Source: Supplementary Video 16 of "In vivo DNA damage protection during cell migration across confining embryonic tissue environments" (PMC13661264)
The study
The authors film neural crest cells migrating through living zebrafish embryos, where the spaces between tissues differ in width along the body, and ask how nuclear shape, the nuclear envelope and DNA respond to confinement.

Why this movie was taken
It tests the effect of extra LaminB2, a nuclear lamina protein. Neural crest cells in the mid-trunk carry emGFP-53BP1 (grey), a truncated 53BP1 reporter that gathers in bright spots (foci) at DNA double-strand breaks. Some cells also express Halo-LaminB2 (magenta, Halo-ligand dye) mosaically; the others serve as controls in the same embryo. Left: overlay; right: emGFP-53BP1 alone. White arrows: Halo-LaminB2-positive cells; cyan arrows: negative cells. Authors' arrowheads mark 53BP1 foci: green in positive cells, yellow in negative cells. Maximum projections, anterior left, dorsal up. Clock in hh:mm, from 00:00 to 05:36; the frame interval is not stated for this movie (about 3 min from the clock and frame count). Scale bar 10 µm.

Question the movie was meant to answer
How do the 53BP1 signal and nuclear shape behave over time in migrating cells with and without Halo-LaminB2?

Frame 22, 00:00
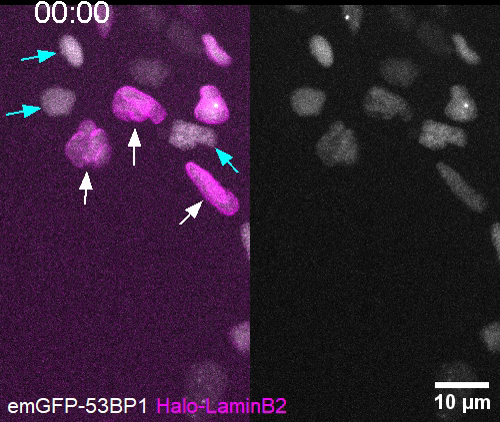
Neural crest cells in the mid-trunk leave the dorsal neural tube and migrate ventrally through narrow gaps between tissues. The nucleus is the largest and stiffest thing each cell must squeeze through. Beneath its envelope lies the lamina, a filament meshwork that includes LaminB2 and helps set how the nucleus bends and whether the envelope holds. In other confined cells, strong deformation can rupture the envelope or damage DNA. Here extra LaminB2 is expressed in only some cells, so neighbours in the same tissue test whether it changes nuclear shape or break formation. The truncated 53BP1 reports breaks by condensing from a diffuse nuclear pool into foci.

At the start, most nuclei sit dorsally, with nearly empty territory ventral to them. All six arrowed nuclei hold diffuse, slightly grainy 53BP1 without a clear focus. Damage is not absent, though: an unmarked LaminB2-positive nucleus already has one bright focus, as does a nucleus at the dorsal edge. Both groups are deformed. LaminB2-positive nuclei are lobed, elongated or creased, with bright LaminB2 lines that are probably envelope folds, and one negative nucleus is notched. Extra LaminB2 therefore does not keep nuclei smooth, but one frame cannot separate confinement from an effect of overexpression.

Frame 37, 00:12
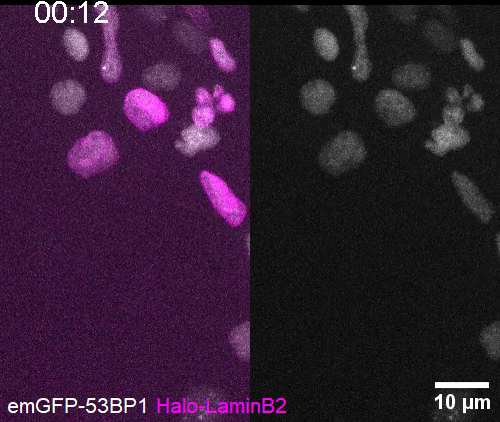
Neural crest nuclei are reshaping within minutes, and the changes run in both directions. The two anterior arrowed LaminB2-positive nuclei lose most of their lobes and round up, so extra LaminB2 does not lock the envelope into a folded shape. The unmarked positive nucleus that began with a 53BP1 focus instead divides into several round lobes. Each lobe keeps LaminB2 and diffuse 53BP1, so it may be a constricted nucleus whose lobes are still joined by unseen bridges. Apoptotic fragmentation is the main alternative, and later frames should separate the two. Its focus is no longer distinct, which need not mean repair. The negative nucleus beside it also grows small lobes, so lobing is not exclusive to LaminB2-positive cells.

The focus-bearing nucleus from the dorsal edge, now clearly LaminB2-positive, moves ventrally as a long, narrow-necked shape, probably squeezed by a tight passage. Its focus persists in the wider leading end. The six arrowed nuclei still show no clear focus, so strong deformation has not quickly produced visible breaks there.

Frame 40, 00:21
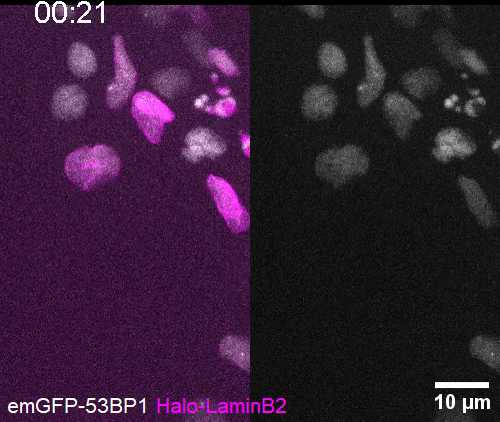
The many-lobed LaminB2-positive nucleus is breaking up, so apoptosis now looks more likely than the earlier idea of one constricted nucleus joined by bridges. Its lobes separate into scattered bodies, some small and dense. LaminB2 and 53BP1 also part company: some fragments become bright for 53BP1 with little LaminB2, as expected if the lamina is dismantled while nuclear contents condense. That brightness should not be read as repair foci. The lobed negative neighbour stays in one piece, so lobing alone does not mean death, and one dying cell cannot implicate extra LaminB2.

The migrating focus-bearing nucleus draws in its long trailing end as it advances ventrally, probably clearing a tight passage. Its focus persists but varies in brightness, so repair cannot be inferred. The brightest LaminB2-positive nucleus becomes tapered and notched, with LaminB2 dimmer ventrally, perhaps from lamina thinning or overlapping folds. It still has no clear 53BP1 focus, so this deformation has produced no visible damage response yet.

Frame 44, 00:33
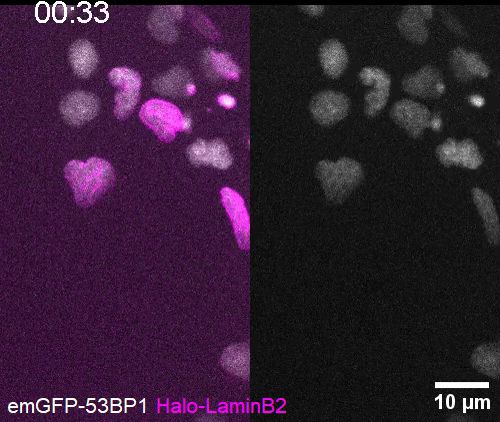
The dying LaminB2-positive cell is now down to compact remnants, strengthening the case for apoptosis. Its scattered pieces coalesce or leave view, and one dense body keeps both 53BP1 and LaminB2. A 53BP1-rich piece arrives from outside to touch the brightest LaminB2-positive nucleus, so it is probably debris rather than a nuclear bleb or repair focus. Zebrafish neural crest cells can engulf dead cells, but contact in a projection does not show engulfment.

The surviving nuclei keep changing shape. The migrating focus-bearing nucleus finishes retracting its tail, then bends into a hook. Its focus fades by 00:30. A weakly LaminB2-positive nucleus far ventral at the posterior edge shows two small foci between 00:21 and 00:27 and has lost them by 00:33. Repair or weakening reporter signal could explain both. The large anterior positive nucleus turns its crease into a deep dorsal notch, while the brightest one becomes more oval and its dim region shrinks, suggesting reversible folding or thinning. The negative neighbour becomes waisted. None of these last three gains a clear focus.

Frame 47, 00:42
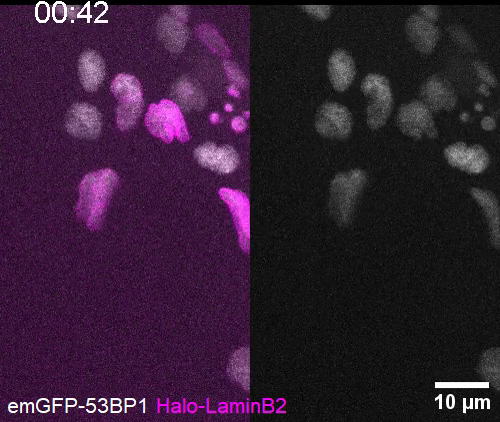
The dead cell's remains are still being broken down, and they come close to mimicking DNA damage in a neighbour. The dense remnant splits into small round bodies that keep LaminB2 while their 53BP1 signal falls. That would fit debris enclosed in acidifying phagosomes, since GFP dims in acid more readily than most Halo dyes, but leakage or proteolysis could do the same. Another body lies over a faint LaminB2-negative nucleus at 00:36 and 00:39, then is no longer distinct by 00:42. It carries LaminB2, so it is probably overlapping debris rather than a repair focus.

The living nuclei remain pliable. The large anterior LaminB2-positive nucleus opens its notch within three minutes, then narrows as it advances ventrally, with a LaminB2-rich streak that is probably a lengthwise fold. The brightest nucleus extends a pointed end, then shortens into ventral lobes; the hooked one straightens and bends again. The negative neighbour loses its deep waist. None gains a clear, lasting 53BP1 focus.

Near the dorsal posterior edge, a LaminB2-negative nucleus loses its outline between 00:36 and 00:39 and leaves a larger, dimmer 53BP1 haze, as expected if its envelope opens for mitosis, though drift out of focus is possible.

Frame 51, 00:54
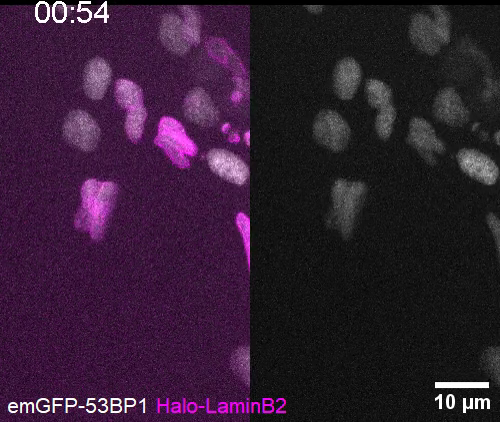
The contrast between the two groups sharpens here, though position may contribute. LaminB2-positive nuclei keep crumpling and refolding, while negative nuclei become smoother or stay rounded. The large anterior positive nucleus swells into a smooth teardrop by 00:45, flattens dorsally by 00:51 with several lengthwise LaminB2 streaks, then is notched dorsally and lobed ventrally by 00:54. Such quick cycling suggests changing cytoskeletal or tissue forces acting on a slack envelope. In other cells, excess farnesylated lamins expand and fold the nuclear envelope, which could supply that slack. For lamin B2, however, a shortened tagged form lobed nuclei while the full-length form did not (PMC9243388), so the effect may depend on the construct. The brightest nucleus narrows and splits ventrally into two lobes; the hooked one straightens but gains a waist. The negative neighbour loses its waist and becomes oval. None of these shows a clear, lasting 53BP1 focus.

At the dorsal posterior edge, the dim 53BP1 haze persists to 00:54 beside a LaminB2-positive nucleus whose LaminB2 outline surrounds a dimmer interior. The haze took the place of a negative nucleus, so that neighbour is probably in mitosis, with its reporter dispersed through the cell. Leakage from the positive nucleus is possible but less likely. Debris persists as small LaminB2-rich bodies.

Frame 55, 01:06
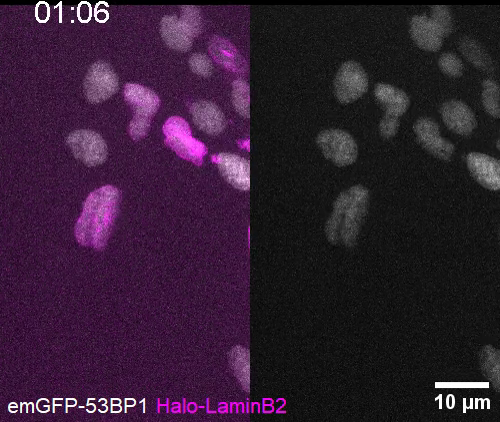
Both groups keep deforming, but the LaminB2-positive nuclei still do so more deeply. The large anterior positive nucleus closes its dorsal notch by 00:57 and is a smoother oblong by 01:06, yet lengthwise LaminB2 streaks remain. The ventral streaks run along a groove of weak 53BP1, which supports lamina-lined folds that exclude nuclear contents. The brightest nucleus is angular until 01:00, then narrows and becomes waisted; the hooked one bends again and regains its waist.

The anterior negative nuclei are not uniformly smooth: one becomes notched at 01:00, rounds up, then forms a blunt point, while the other narrows and recovers. None of these nuclei gains a clear, lasting 53BP1 focus.

At the dorsal posterior edge, the 53BP1 haze is replaced from 00:57 by a compact LaminB2-negative nucleus, about 18 minutes after the haze first appeared. That fits a cell leaving mitosis and rebuilding its envelope, although only one daughter is clear. The LaminB2-positive nucleus beside it keeps its outline and gains an internal LaminB2 streak, probably another fold, so it shows no sign of rupture.

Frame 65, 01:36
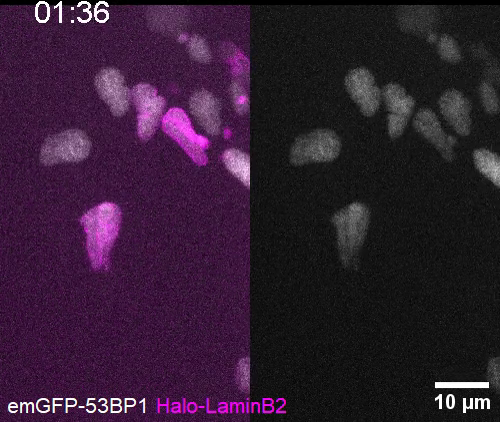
The LaminB2-positive nuclei fold and branch, while their negative neighbours mostly stretch as whole, smoother bodies. The large anterior positive nucleus splits ventrally into finger-like lobes by 01:12, grows an anterior shoulder, then narrows from 01:27 into a wedge with its thin end leading ventrally. The cell is probably feeding its nucleus into a tighter gap, or pulling on it through the cytoskeleton. LaminB2 still lines this tip although 53BP1 is weak there, so the tip is probably a thin, folded extension. In other cells, blebs lost B-type lamin when they ruptured and kept it when intact (PMC11888350), which favours an unruptured tip here.

The brightest nucleus forks ventrally by 01:12, closes the gap around 01:21 and forks again by 01:27, so the lobes belong to one pliable nucleus. The hooked one straightens, folds tightly by 01:27 and opens again.

Among negative nuclei, the anterior one rounds up and then elongates as it shifts anteriorly; its dorsal neighbour lengthens and becomes slightly waisted. None of these nuclei gains a clear 53BP1 focus. The LaminB2 spot over a faint posterior nucleus has no matching 53BP1 spot, so it is more likely debris or a fold. At the dorsal edge, a compact negative nucleus swells at 01:33 into a large, dim 53BP1 haze, probably as its envelope opens for mitosis.

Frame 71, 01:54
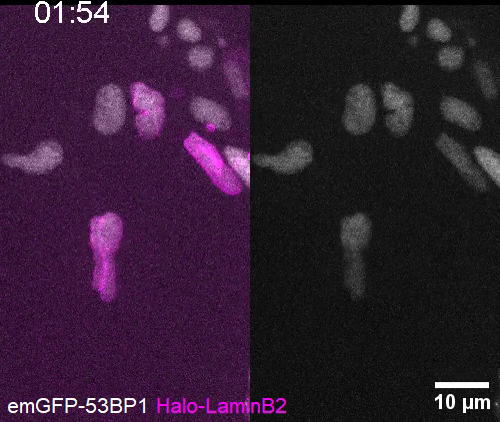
The large anterior LaminB2-positive nucleus now advances front first. Its ventral tip moves about three times as far as its dorsal end, drawing the wedge into a thin tail by 01:42. The tail widens into a lobe beyond a neck by 01:51, consistent with nuclear contents being fed through a constriction. The lobe keeps LaminB2 but weak 53BP1, so it is probably thin. Even this hourglass shape brings no clear focus.

The brightest nucleus absorbs its side lobe by 01:42 and slides ventrally and posteriorly as a rod, while the hooked one keeps a sharp, LaminB2-lined cleft. The anterior negative nucleus also draws out a narrow anterior tail by 01:54, so thin tails are not exclusive to LaminB2-positive nuclei.

At the dorsal edge, the large 53BP1 haze elongates by 01:48 and is replaced by two compact negative nuclei at 01:51, about 18 minutes after it formed. This is probably mitosis: the reporter disperses when the envelope opens, then re-enters the daughter nuclei.

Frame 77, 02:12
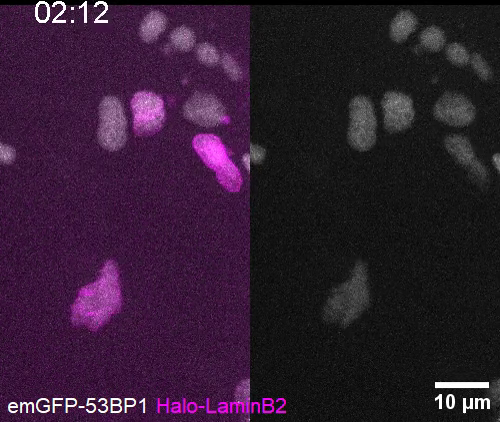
The large anterior LaminB2-positive nucleus completes its squeeze by emptying its rear into its front. From 01:57 its ventral end puts out a side lobe that grows as the dorsal bulb shrinks to a thin tail, so nuclear contents are probably flowing through the neck. The rear barely moves until about 02:06, then advances roughly 6 µm in six minutes as the nucleus shortens into a ragged wedge. Rear contraction pushing, or pulling from the front, could drive this; neither is visible. The side lobe carries LaminB2 and joins the main body by 02:12, favouring a branch into wider space over an envelope rupture bleb. No clear 53BP1 focus follows this passage.

The hooked nucleus opens its cleft by 02:03 and becomes compact, while the brightest one changes from a rod to a waisted shape. Among negative nuclei, the anterior one is leaving view and its dorsal neighbour narrows lengthwise. The LaminB2 spot beside the posterior negative nucleus shifts around its edge, which favours debris over a fold.

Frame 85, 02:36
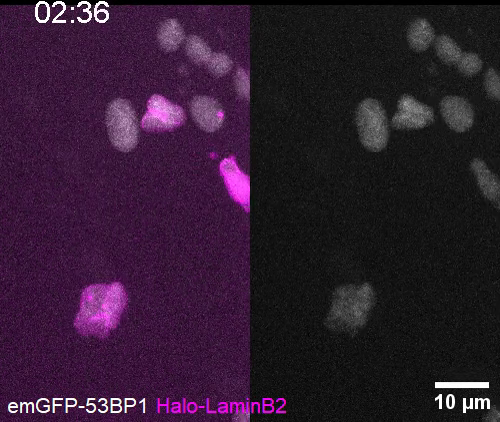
A dorsal LaminB2-negative nucleus forms the first clear new 53BP1 focus in several intervals. It is sharp at the nuclear edge at 02:24 and 02:27, faint by 02:33 and gone by 02:36. This probably marks a brief break response, although repair, loss of the reporter or movement out of focus could end the signal. The nucleus is nearly round, so damage does not require severe visible deformation at that moment. It is also one of the two nuclei that appeared at 01:51, so the focus forms about half an hour after division. In other cells, 53BP1 gathers in newborn G1 nuclei on DNA left under-replicated by the mother (PMC5751214). That could explain this focus, though it is short-lived and seen in only one daughter.

The large anterior LaminB2-positive nucleus draws in its dorsal tail by 02:21 and becomes compact but wrinkled, with little further ventral advance. It has probably relaxed after its squeeze, while excess envelope stays folded; still no clear focus follows. The hooked nucleus becomes three-cornered around a LaminB2-rich crease, while its anterior negative neighbour broadens into a smooth oval. The brightest nucleus loses its waist and starts to leave view posteriorly.

The LaminB2 spot keeps company with the posterior negative nucleus, alternately beside and over it, without matching 53BP1. This fits debris carried by that cell, perhaps engulfed.

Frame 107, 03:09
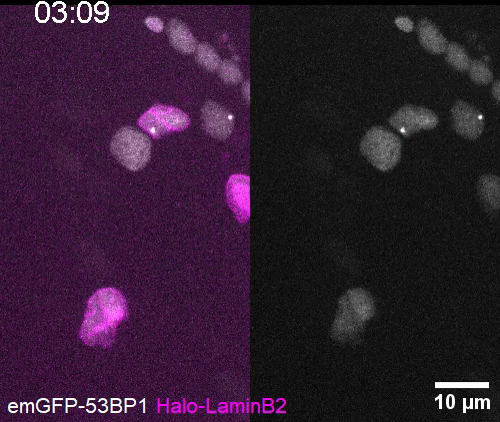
Both groups now mount a clear 53BP1 response at almost the same time. Neither the formerly hooked LaminB2-positive nucleus nor its posterior negative neighbour shows a focus at 02:57. The positive one has a bright focus at 03:00 and the negative one at 03:03, and both persist at 03:09, probably as 53BP1 gathers from the diffuse pool at a break. Extra LaminB2 therefore neither prevents foci nor is needed for them.

The positive nucleus pushes a lobe anteriorly by 02:48, then lengthens along the body axis with LaminB2-lined folds. Its focus lies at the ventral edge, beside the anterior negative nucleus, so local compression might contribute; replication stress or imaging damage remain possible. The negative nucleus has been only mildly deformed, and its focus shifts to the posterior edge, perhaps as chromatin or the whole nucleus rotates. The LaminB2 debris had already moved off this nucleus and lacked 53BP1, so it does not explain the focus.

The large anterior positive nucleus becomes waisted around a bright fold but stays focus-free, while the anterior negative one rounds up.

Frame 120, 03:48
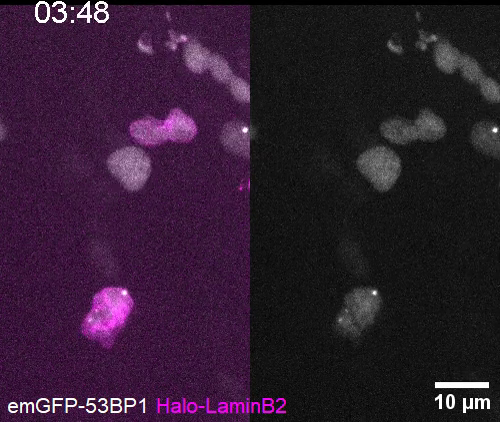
Break responses now take different courses in neighbouring nuclei. The formerly hooked LaminB2-positive nucleus dims its focus at 03:15 and loses it by 03:21, while pushing out an anterior lobe. The lobe fills until the nucleus is a dumbbell with a LaminB2-lined waist, so deeper bending brings no new focus. The posterior negative nucleus keeps its bright focus, about 45 minutes so far, and briefly shows a weaker second spot, suggesting a slower-repairing or more complex break. One nucleus of each kind cannot show a LaminB2 effect.

The large anterior positive nucleus, long focus-free, flares a focus at 03:30 that fades by 03:39. A brighter one appears at its dorsal edge at 03:42 and persists, and weaker anterior spots join it by 03:48. The first comes nearly 80 minutes after its squeeze, with little advance since. Delayed damage, ongoing crumpling or replication stress are all possible, and it is unclear whether the 03:30 and 03:42 foci mark one site.

At the dorsal edge, 53BP1-rich fragments and a crescent, initially with some LaminB2, appear where the small bright nucleus was, probably another apoptotic cell.

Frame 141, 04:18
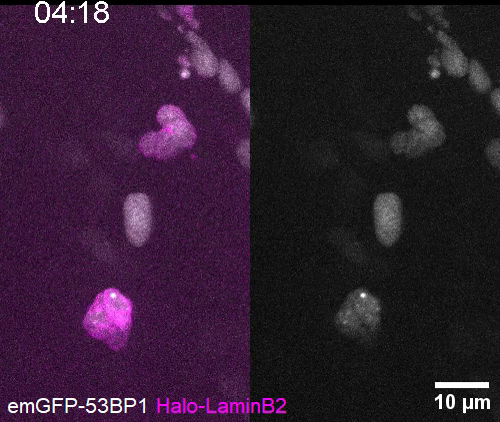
The anterior LaminB2-negative nucleus makes the clearest advance here without an obvious LaminB2-lined fold or clear 53BP1 focus. Its ventral end leads, stretching the nucleus into a club by 03:57. The rear then catches up, and the nucleus moves about 9 µm overall, slowing after 04:09 as a smooth capsule. Sustained channel-like confinement could explain that shape, although lengthwise cytoskeletal tension is possible.

The formerly hooked LaminB2-positive nucleus bends around its LaminB2-rich cleft again and advances little, still focus-free.

In the large anterior positive nucleus, an anterior focus persists throughout, so break signalling never stops. The dorsal focus weakens at 04:00 and is lost from 04:03 to 04:09, then one is bright near the dorsal tip from 04:12 to 04:18. This could be a new break or the original site reappearing after dispersal or movement out of range.

The posterior negative nucleus keeps its focus until at least 04:12, nearly 70 minutes in all. None is visible at 04:09, 04:15 or 04:18, but part of the nucleus then lies out of view, so repair is uncertain. Dorsal fragments round into small bodies, some LaminB2-positive, supporting apoptosis.

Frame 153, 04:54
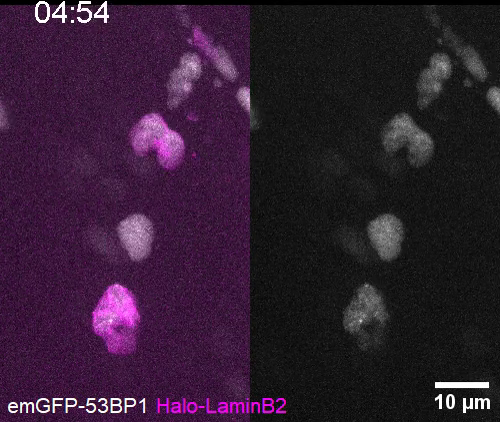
The large anterior LaminB2-positive nucleus keeps signalling from more than one break site, and the sites brighten and fade at different times. The anterior focus peaks at 04:30 as the dorsal one dims. The dorsal focus is bright again through 04:42 and then weakens, while the anterior one fades by 04:45. Another focus appears at 04:48 deeper in the nucleus and is still present at 04:54. This fits separate breaks, although folding or rotation could carry one site inward. The nucleus hardly advances. Its ventral lobe keeps LaminB2 but little 53BP1, and a gap poor in both opens above it, probably between folded lobes, with the new focus close by.

The hooked LaminB2-positive nucleus draws in its anterior lobe and bulges posteriorly, so its cleft turns from anterior to ventral. The LaminB2-rich crease persists, perhaps as a hinge, without a focus.

The anterior negative nucleus shortens and broadens after advancing about 3 µm, so its capsule shape was temporary, probably from relaxing tension or a widening space.

A negative nucleus leaves the dorsal edge ventrally, strongly lobed by 04:54. Its bright spot carries some LaminB2, so overlapping debris is likelier than a repair focus.

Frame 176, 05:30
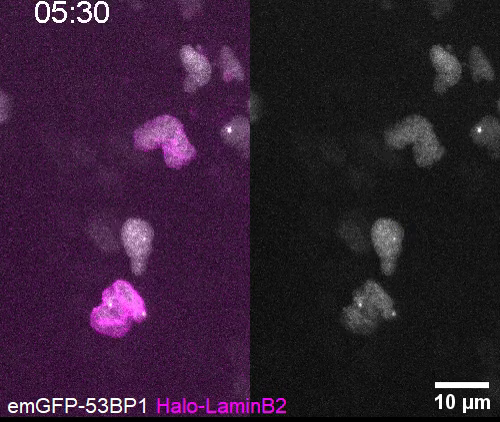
The anterior LaminB2-negative nucleus pushes into a narrower space again, with weak break responses around the squeeze. A small dorsal focus flashes at 05:00, while the nucleus is still nearly round. Its ventral end then tapers by 05:06 and becomes a necked tip by 05:30, while its wide dorsal body hardly moves. The authors mark a second small focus at 05:27, still visible at 05:30. It lies in the wide part rather than the neck. Strain could contribute, but the earlier flash before the taper makes chance timing at least as likely. Its earlier advance brought no clear focus.

The large anterior LaminB2-positive nucleus draws its ventral lobe back about 3 µm and closes the gap, then crumples into lobes separated by clefts. A focus appears at its posterior edge by 05:12 and stays sharp, joined by an inner anterior one from 05:18 as the deeper focus fades, so break signalling continues without net advance. The hooked positive nucleus partly opens and refolds, still focus-free.

The dorsal negative nucleus loses its bright spot, supporting debris, and shortens back dorsally instead of continuing ventrally. Posteriorly, a dim negative nucleus enters view at 05:15 already carrying a bright focus. It may be the earlier focus-bearing nucleus returning, but the gap in view prevents tracing it.

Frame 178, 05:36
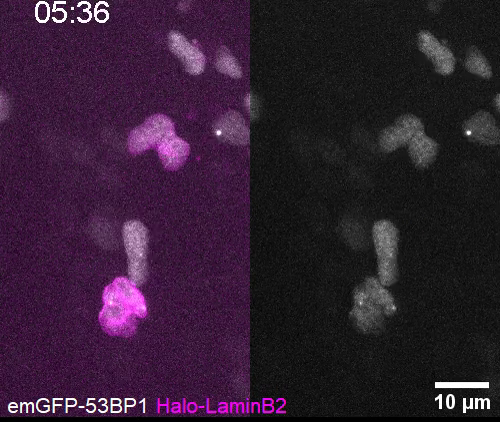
The anterior LaminB2-negative nucleus is feeding its bulk into the neck. Its ventral tip advances about 2 µm to meet the large LaminB2-positive nucleus while its dorsal end stays put, and the dorsal body narrows as the neck widens, leaving a rod by 05:36. Its faint 53BP1 focus is unclear at 05:33. A weak spot 3 µm farther ventrally at 05:36, barely above the nuclear texture, could be the same break carried along with the chromatin, a new one or no focus at all.

The large positive nucleus draws in its anterior lobe but stays creased, and both foci dim without vanishing, so repair is uncertain. The hooked one pinches into two rounded lobes, still focus-free. The posterior negative nucleus keeps its bright focus at the anterior edge without obvious severe deformation.

The movie ends with breaks in both groups. LaminB2-positive nuclei fold more persistently, but deep folding does not reliably produce a focus, and so few nuclei cannot show whether extra LaminB2 changes damage.

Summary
Mid-trunk neural crest cells must carry their large nuclei through narrow tissue gaps, and these nuclei behaved as pliable bodies throughout. LaminB2-positive nuclei folded, lobed and reopened within minutes along LaminB2-rich creases. Negative nuclei also notched, tapered and stretched, but were usually smoother. The large anterior positive nucleus led with a thin tip from 01:27, became an hourglass by 01:54 and emptied its rear forward by 02:12, without a clear focus. It then advanced little, flared a focus at 03:30 and held foci from 03:42 to the end, often at two sites.

Another positive nucleus began with a focus that faded by 00:30, then formed a new one at 03:00 that was gone by 03:21. A posterior negative nucleus formed one at 03:03 that lasted until at least 04:12, nearly 70 minutes. The anterior negative nucleus advanced as a capsule after 03:48 and squeezed again by 05:30, with small brief foci at 05:00 and 05:27. One positive cell fragmented from 00:12, probably by apoptosis. Dorsal negative cells probably divided around 00:57 and 01:51.

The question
The movie answers partly. It clearly shows the behaviours: 53BP1 foci come and go in both groups, including positive nuclei (00:00, 03:00, 03:30 and from 03:42) and negative ones (02:24–02:33, 03:03–04:12, 05:15–05:36). Nuclear shape is dynamic in both. Positive nuclei fold more deeply and persistently (00:54, 03:48, 05:36), while negative nuclei more often deform as smooth wholes (04:09, 05:36), with exceptions at 00:42 and 01:54. Extra LaminB2 neither prevents foci nor is required for them. Whether it changes their frequency or duration remains unanswered: few nuclei stay in view, their positions differ, and LaminB2 dose and cell-cycle stage are unknown.

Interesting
First, break signalling may be uncoupled from the squeeze. The large positive nucleus had no clear focus during its 01:54–02:12 passage, but gained foci nearly 80 minutes later. Delayed damage, continued crumpling or replication stress could explain this. The timing is clear; the cause is not. A nearly round negative nucleus also formed a focus at 02:24, about half an hour after it emerged from an apparent division. In other cells, 53BP1 gathers in newborn G1 nuclei on under-replicated DNA (PMC5751214), so the cell cycle may matter as well as confinement. Pairing 53BP1 with PCNA and an envelope-rupture reporter in many cells would help.

Second, the large nucleus led with a thin, 53BP1-poor tip that kept LaminB2 (01:36–01:54). In other cells, blebs lost B-type lamin on rupture and kept it when intact (PMC11888350), so this may be a folded, intact envelope with little chromatin; I am moderately sure. The slack could come from extra LaminB2, but full-length lamin B2 did not lobe nuclei in another system (PMC9243388). Chromatin and inner-membrane labels at high axial resolution, plus an NLS leakage reporter, could test it.

Third, debris from the dying cell kept LaminB2 while losing 53BP1 (00:42), and one spot accompanied a negative nucleus (01:54–02:36). A neighbour may have engulfed it and acidified it. Confidence is low, since projections cannot show enclosure. Membrane and phagosome markers, with pH-sensitive dyes, would test this.

